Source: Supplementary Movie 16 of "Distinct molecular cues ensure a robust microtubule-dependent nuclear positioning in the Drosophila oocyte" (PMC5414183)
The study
The authors film living, dissected Drosophila egg chambers in 3D and use lasers, drugs and genetics to ask which forces and molecules move the oocyte nucleus between stages 6 and 7 of oogenesis.

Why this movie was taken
Sites of microtubule nucleation are hard to detect in the crowded oocyte. Egg chambers were therefore incubated for 1 h in colcemid (0.25 µg/ml), which depolymerises microtubules. The drug was then inactivated locally, in a chosen region, with a pulsed 355 nm UV laser. Microtubules are marked by Jupiter-GFP, a microtubule-associated protein fused to GFP (shown in grey). Single panel, spinning disk confocal. The printed clock runs from 0.00 to 181.56 s, over 180 frames, so about 1 s apart on average. It is not stated whether time zero is just before or just after the UV pulse, nor where in this view the pulse was aimed. A scale bar is drawn without a length; the related figure uses 10 µm.

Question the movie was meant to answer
Does the microtubule signal in the oocyte change after local inactivation of colcemid, and if so where and when?

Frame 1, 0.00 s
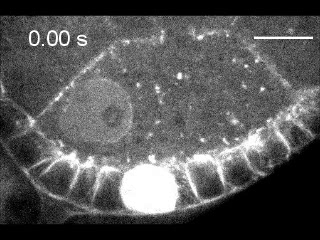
This is a Drosophila egg chamber around stages 6–7: the large oocyte is fed by nurse cells through ring canals and sheathed by columnar follicle cells, seen along its lower border. A gap in the nurse cell–oocyte boundary, flanked by bright edges, is probably one such canal. Normally, dynamic microtubules fill the oocyte, carry cargo, and, in other work, push the nucleus from the posterior toward an anterior corner. Here the nucleus sits close to the nurse-cell border and the lateral follicle cells; the dark body within it is probably the karyosome or nucleolus.

Colcemid holds tubulin in a form that cannot sustain polymer. Destroying the drug locally should let microtubules regrow, so the earliest Jupiter-GFP should mark where nucleation is strongest: the nuclear envelope, cortex or cytoplasm.

At the start the oocyte appears largely depolymerised: Jupiter-GFP is diffuse, with no resolvable filaments, and fills the nucleus more brightly than the cytoplasm. Only a faint nuclear rim and scattered puncta stand out; the puncta could be residual polymer, nucleating sites or aggregates. Follicle cells keep strong apical and lateral signal, suggesting more drug-resistant microtubules. One round follicle cell is saturated, perhaps mitotically arrested or dying. Whether the pulse has already fired cannot be told.

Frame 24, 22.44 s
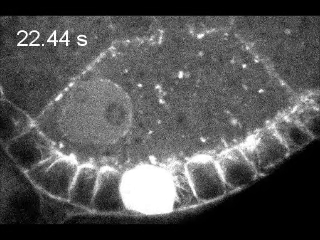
The oocyte is still essentially without a microtubule network. After 22 s its cytoplasm shows no convincing Jupiter-GFP filaments, and the nucleus holds its place beside the nurse-cell border. Most cytoplasmic puncta stay close to where they were; a few shift slightly, turn or look briefly rod-like. Such jitter without directed runs fits small tubulin or Jupiter assemblies that lack tracks to travel on, and none has yet sprouted an aster.

The nuclear envelope is the place to watch, but it shows no growth so far: the Jupiter-GFP rim facing the oocyte interior stands out from its surroundings no more now than at the start, so any beading there is noise.

The follicle cells keep their fibres, including those next to the saturated cell, with unchanged contrast. Their pattern shifts only gradually, so nothing points to regrowth in them either. Either the pulse has not fired, or nucleation in the oocyte is still below what Jupiter-GFP can reveal.

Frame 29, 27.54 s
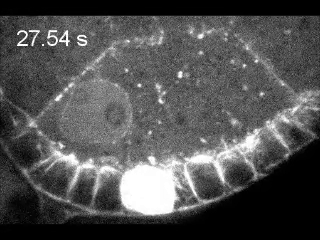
The oocyte remains in its depolymerised state: over these 5 s no Jupiter-GFP filament or aster appears in the cytoplasm, and the nucleus keeps its position. The larger puncta, including the short chain in mid-cytoplasm, keep almost the same arrangement and sprout nothing convincing, so at this stage they behave as stable aggregates or residual polymer rather than active nucleation centres.

Small Jupiter-GFP spots dot the nuclear envelope facing the oocyte interior, but they brighten and fade without accumulating. They could be very short, unstable polymers, yet their changes are no larger than noise.

The follicle cells also keep their outlines and fibres, changing no faster in these seconds than before. With nothing growing in the oocyte or around it, the drug appears still to be active throughout the field.

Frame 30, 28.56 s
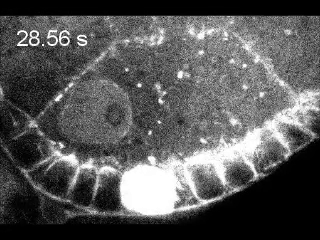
The oocyte has no new microtubule network yet, but the colcemid-inactivating pulse has probably just fired. Within one second, Jupiter-GFP drops in the cytoplasm around the nucleus, while signal rises in the far half of the oocyte and along the follicle cells there. The dim zone also reaches the neighbouring nurse cell and the follicle cells beneath the nucleus. A change that crosses several cell membranes at once fits light-induced bleaching around the nucleus better than a cellular response. Coarser grain throughout suggests a simultaneous contrast change, so the gain on the far side, including the thicker-looking apical follicle signal, cannot be read as polymerisation.

The puncta and nucleus hold position, and neither the nuclear rim nor the cortex sprouts a resolvable filament. If this is the pulse, the preceding 27 s were the drugged baseline, explaining why nothing grew; regrowth should be judged from here, especially around the nucleus.

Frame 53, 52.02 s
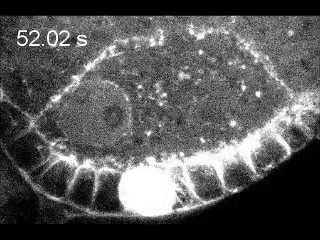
The oocyte is now regrowing microtubules around its nucleus, which supports the pulse having fired just before 28.56 s. The response starts within seconds: a short strand stands off the nurse-cell border beside the nucleus, on the nurse-cell side, from about 30 s. By 31-36 s a cytoplasmic punctum above the nucleus draws out a tail toward the cortex. The cortex along that border gains about a sixth more Jupiter-GFP within 6 s and about half more by 52 s, and from about 40 s a straight filament angles from it into the cytoplasm. That punctum becomes a bright rod, then a thin filament by 48-52 s, and others nearby sprout curved extensions, so my earlier view of them as inert looks wrong. In other Drosophila oocytes, foci left after colcemid hold stable minus ends and regrow microtubules after UV (PMC4943857), so these may be seeds too.

The nuclear envelope facing the interior carries more persistent spots, probably short polymers. Far-side puncta change less, as expected of local release.

The cytoplasm around the nucleus regains much of its lost signal within about 20 s while far-side cytoplasm dims, probably through diffusion of unbleached Jupiter-GFP, which may also let active drug back in. The nuclear interior hardly changes and only looks darker by comparison, so its Jupiter-GFP exchanges slowly.

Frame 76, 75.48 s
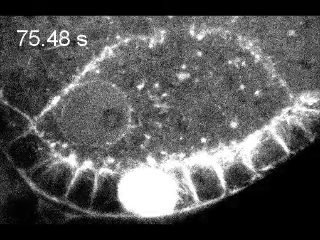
The oocyte keeps regrowing microtubules near its nucleus, but the new polymer is short and unstable rather than a network. The straight filament that angled from the nurse-cell-side cortex shortens and is lost by about 64 s, by depolymerisation or by tilting out of the plane. The cortex beside the nucleus nevertheless becomes a thicker, more continuous Jupiter-GFP band, so polymer is probably accumulating there.

The nuclear envelope now gives better evidence of nucleation: from about 64 s its interior-facing rim carries persistent spots, and by 67–75 s short spurs project from its lower part into the cytoplasm. Microtubules anchored at the envelope would look like this, though cytoplasmic ones ending there would too. Nearby puncta change between dots and short rods, while far-side puncta change less.

The nurse cell beside the nucleus grows a longer curved filament by 71–75 s, consistent with drug inactivation there too. The nucleus does not move appreciably; its fuller outline and the altered far follicle cells may reflect a focus shift.

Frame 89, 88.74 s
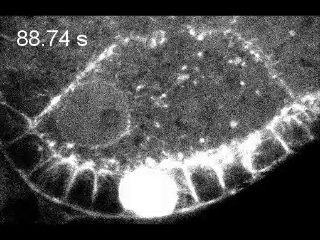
The oocyte's clearest gain is now at its nuclear envelope. From about 83 s the Jupiter-GFP spots on the interior-facing rim join into a more continuous arc, extending by 85-89 s around the lower side, where the rim signal has nearly doubled since about 70 s, while the rim facing the nurse cells stays faint. This lasting asymmetry suggests that short polymer is accumulating on the posterior-facing side of the nucleus, the hemisphere that in other work is richer in nucleation sites and in Mud (PMC10814754). The spurs seen earlier are no longer distinct, so filaments may be lying along the envelope or turning over quickly; a small focus change could also sharpen the arc.

The cortex beside the nucleus becomes smoother and loses about a sixth of its signal without narrowing, which weakens my claim of continuing accumulation there. Nearby cytoplasmic puncta still reshape between dots and short rods without forming an aster. The adjacent nurse cell loses its long curved filament within seconds, and short strands appear closer to the oocyte border from about 83-85 s. The nucleus holds position over these seconds, as expected of one that has already reached the anterior border.

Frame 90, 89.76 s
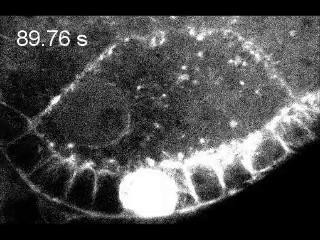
The oocyte has probably just received a second colcemid-inactivating pulse. Within one second Jupiter-GFP falls by about half in the nucleus and the cytoplasm around it, and drops in the adjoining nurse cell and in the follicle cells beneath, while the far half of the oocyte and the nurse cell beyond it look brighter. The same pattern appeared at 28.56 s, about 61 s earlier, which strengthens the reading of that event as a pulse aimed at the nuclear region. A drop across several cells at once, and inside the nucleus where no filaments lie, fits bleaching by the light, with a contrast change explaining the far-side gain, so neither is microtubule loss or growth.

The arc on the interior-facing nuclear envelope survives as a thin, nearly continuous line, and the nurse-cell-side cortex and most puncta also persist, though dimmer. Fine strands in the adjacent nurse cell fade from view, but this need not mean depolymerisation. The nucleus stays put. If drug had diffused back and limited the first regrowth, this pulse should allow a new round, to be judged from here.

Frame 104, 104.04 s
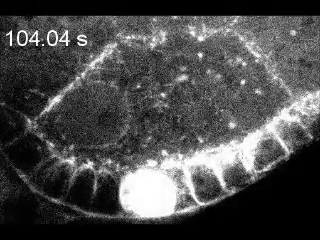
The oocyte starts a second round of microtubule regrowth, again led by the cortex facing the nurse cells. Within about 7 s of the presumed second pulse, this cortex changes from a patchy line to a brighter, nearly continuous Jupiter-GFP band, and by 102-104 s faint strands lie between it and the upper side of the nucleus. Repeating the cortical response after a second pulse makes release from colcemid a better explanation than drift, and suggests that drug had indeed limited the first round.

The nuclear envelope responds differently. Its interior-facing arc loses its crisp line and becomes beaded, with tiny spurs standing off it at about 96-100 s, and then looks fuzzy, while faint signal appears along the upper rim by 102-104 s. Polymer may be turning over or spreading around the envelope, but a focus change could do the same. Nearby puncta extend rods and a curved strand that are longest at about 96-98 s, then give way to a loose group of thin strands, so growth there remains unstable. The adjacent nurse cell regains short strands by 104 s. The nucleus does not move over these seconds.

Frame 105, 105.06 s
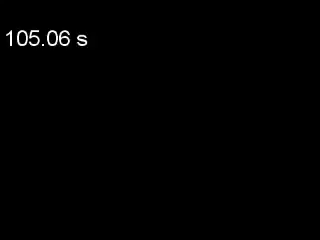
The egg chamber cannot be read at this moment, because Jupiter-GFP vanishes everywhere within one second, including the follicle cells, the nurse cells and the saturated round cell. No biology would do this: microtubule loss would leave diffuse Jupiter-GFP in the cytoplasm, as the drugged oocyte showed at the start, and bleaching would not erase the brightest cell and the background together. A blank exposure, such as a closed shutter or a dropped frame, is far more likely.

The second round of regrowth is therefore neither supported nor weakened. The gap could accompany another UV pulse, but neither presumed pulse, at 28.56 and 89.76 s, blanked the image, and this comes only about 15 s after the second. When signal returns, a fresh drop confined to the nuclear region would favour a pulse, whereas an unchanged cortical band and nuclear rim would point to a simple interruption.

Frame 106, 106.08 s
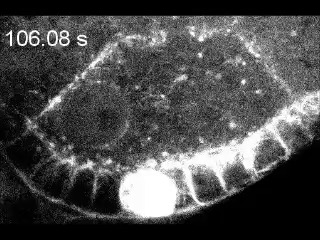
The oocyte comes through the gap with its regrown polymer apparently intact, so the blank was most likely a missed exposure. The nurse-cell-side cortex is again a bright, nearly continuous Jupiter-GFP band. Faint strands still lie between it and the upper side of the nucleus, and a thin, broken arc marks the interior-facing envelope. These are the features the second round had produced by 104 s, so that regrowth still stands, and nothing new can be credited to a 2 s interval.

The follicle cells beneath the nucleus and the nurse cell beside it remain dim, but they were already dimmed by the earlier presumed pulses. The cytoplasm around the nucleus shows no obvious fresh loss, which argues against a third pulse during the gap without excluding it. Scattered puncta and short rods persist without an aster, the adjacent nurse cell keeps short strands, and the nucleus holds its place.

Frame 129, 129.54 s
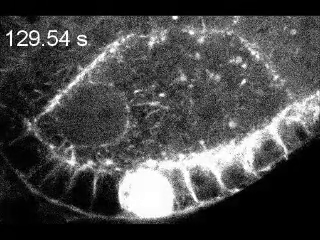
The oocyte's second round of regrowth now yields resolvable microtubules, going further than the first. The cytoplasm facing the interior side of the nucleus gains short Jupiter-GFP rods by about 121 s. From about 125 s a nearly straight filament, about half a nuclear diameter long, reaches the envelope at the spot that had brightened there since about 121 s, with curved strands beside it. It could have grown out from that envelope spot, or from nearby puncta toward it; its polarity cannot be read.

The envelope carries a thin, nearly complete rim by 125-129 s wherever it can be told apart from the cortex. Strands between the upper nucleus and the nurse-cell-side cortex persist, and that cortex becomes a smooth band, so polymer is gathering at several sites rather than one organising centre.

The adjacent nurse cell also gains short filaments, whereas far-side puncta sprout none, as local drug release predicts. Fading of the dark nuclear body, while the nucleoplasm around it keeps its level, suggests slight focal drift, which may sharpen the rim. The nucleus keeps its place over this stretch.

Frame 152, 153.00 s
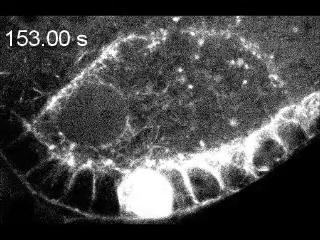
The oocyte now grows microtubules that appear rooted at its nuclear envelope, stronger evidence for nucleation there than the rim alone. The straight filament of the last interval breaks up by about 134 s, but another meets the envelope close by from about 135 s, lasts some 10 s and is lost by 147 s, so individual microtubules still turn over quickly or leave the focal plane. By about 136 s a short Jupiter-GFP spur also stands off the lower interior-facing envelope; it stays through this interval and becomes forked by 153 s, with curved strands in the cytoplasm beyond. Capture of cytoplasmic filaments remains possible.

The nurse-cell-side cortex changes from a smooth band to a frayed one from about 142 s, with strands reaching the upper nucleus. Longer filaments also appear in the adjacent nurse cell, while far-side puncta remain bare. The nuclear surroundings keep their level around 151 s, when a third pulse would have been due at the earlier spacing, so this growth still follows from the second.

The nucleus now sits slightly nearer the follicle cells than before the first pulse, by roughly 5% of its diameter, while the nurse-cell border has held still. A weak push from the interior side would look like this, but so could focal drift, which the fading nuclear body indicates.

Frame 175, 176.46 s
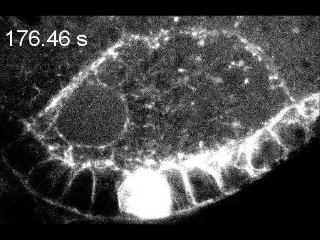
The oocyte's nuclear envelope now carries Jupiter-GFP around almost all of the circumference that can be resolved from the cortex, completing a gradual filling that has taken the whole regrowth; the interior-facing side, once the only bright face, is brightening again by 170-176 s. The last gain is near the nurse cell-follicle cell corner, where from about 161 s a strand links envelope and cortex and persists to 176 s. Short polymer probably now forms or is captured all around the nucleus. Slight focal drift may also sharpen the outline, since distant follicle cell borders change too.

Individual microtubules remain short-lived: the forked spur on the interior side draws in to a single point by about 164-166 s and is gone by about 170 s, and the straight filament in the adjacent nurse cell disappears by 168 s. The nurse-cell-side cortex stays strong but frayed. Short rods now appear farther into the oocyte, and some far-side puncta look elongated, perhaps because released tubulin is spreading or drug inactivation is less local than I assumed.

The nucleus stays within a few percent of its diameter of its earlier place, although its envelope and the cortex are now linked by polymer.

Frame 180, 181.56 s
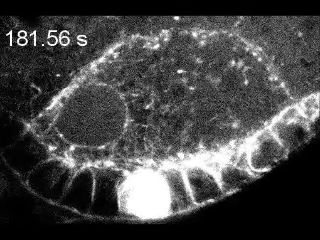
The oocyte ends the movie with sparse, rapidly changing microtubules around its nucleus rather than a restored network. The upper nuclear envelope gains a clearer Jupiter-GFP line from about 178 s, while the curved strand that joined it to the nurse-cell-side cortex fades. The filament may have collapsed onto the envelope, or been lost as the rim came into focus. The strand at the nurse cell-follicle cell corner persists, so some links outlast others. Short strands again stand off the interior-facing envelope by 180-181 s, and a thin, straight one runs between the cortex and the cytoplasm above the nucleus from about 178 s to the end. The adjacent nurse cell keeps a short, curved filament.

Across the movie, regrowth followed the presumed pulses at the cortex, nuclear envelope and cytoplasmic puncta, suggesting several regrowth sites rather than one centre; capture at the envelope remains possible. The nucleus ends about 5% of its diameter from its starting place, shifted toward the follicle cells and away from the oocyte interior while the nurse-cell border held still. That direction would suit a push from behind, but the focus also drifted, and a nucleus already at the anterior border by stage 7 (PMC10814754) has little way left to go, so its small displacement says little about force.

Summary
The oocyte's microtubules normally organise its cargo and, in other work, push its nucleus forward. Colcemid holds tubulin in a form that cannot sustain polymer, so destroying the drug locally should reveal where regrowth begins. From 0 to 27.54 s the oocyte contained diffuse Jupiter-GFP and puncta but no resolvable network. Sudden dimming around the nucleus at 28.56 s, and again at 89.76 s, probably marks UV pulses; there was no third. After the first, a strand at the nurse-cell border and a tail on a nearby punctum appeared within about 2-8 s, the facing cortex gained about half more signal by 52 s, and the interior-facing nuclear envelope gained an arc by 85-89 s. After the second, the cortical band re-formed within about 7 s, a filament about half a nuclear diameter long met the envelope by 125-129 s, and a forked spur stood on it by 153 s. Jupiter-GFP lined most of the resolvable envelope by about 125 s and almost all by 166 s. Individual filaments usually lasted seconds to tens of seconds. The nucleus shifted by only about 5% of its diameter, toward the follicle cells, which focal drift could partly explain.

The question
Yes, near the nucleus, though cause and sites are inferred. The oocyte has no network through 27.54 s, but carries cortical and perinuclear polymer at 52.02 s and resolvable filaments at 129.54 s, with a nearly complete nuclear rim at 181.56 s. Regrowth is strongest at the nurse-cell-side cortex, the nuclear envelope and the cytoplasm between the nucleus and oocyte interior. The far half of the oocyte serves as an internal comparison: its pattern kept changing at about the baseline rate, while that beside the nucleus changed faster after each pulse. This, and the repeat after 89.76 s, support local drug inactivation as the cause. However, the pulse times and target are inferred, there is no separate unpulsed egg chamber, and contrast and focus change. Polymer at the envelope could be nucleated there or captured, so these frames suggest several regrowth sites without proving nucleation.

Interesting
Cytoplasmic puncta near the nucleus reshaped into short rods or curved strands from about 31 s, soon after the first pulse. In other Drosophila oocytes, foci that remain in colcemid hold stable minus ends with Patronin and regrow microtubules after UV, and centrosomes lie near the nucleus (PMC4943857), so these could be either. Confidence is moderate to high for reshaping, low for identity. Imaging them with Patronin, a centrosome marker and the plus-end marker EB1 would test this.

The nucleus began brighter than the cytoplasm in Jupiter-GFP and ended no brighter. It lost signal in steps at the two presumed pulses and changed little between them, while the cytoplasm beside it refilled. Bleaching of a nuclear pool that exchanges slowly explains this better than export into new polymer. Confidence is moderate. Nuclear FRAP, with UV but no colcemid as control, would test it.

Envelope signal first favoured the oocyte interior, reached the lower side by 85-89 s and most of the rim by about 125 s. Other work finds more nucleation sites on the posterior hemisphere (PMC10814754), so nucleating activity might be polarised and then spread, or microtubules might be captured progressively. Confidence is low to moderate, because focus drifted. Volumetric imaging of EB1 comets with a nuclear envelope marker would show where growth starts and its direction, and whether the small nuclear shift is real.

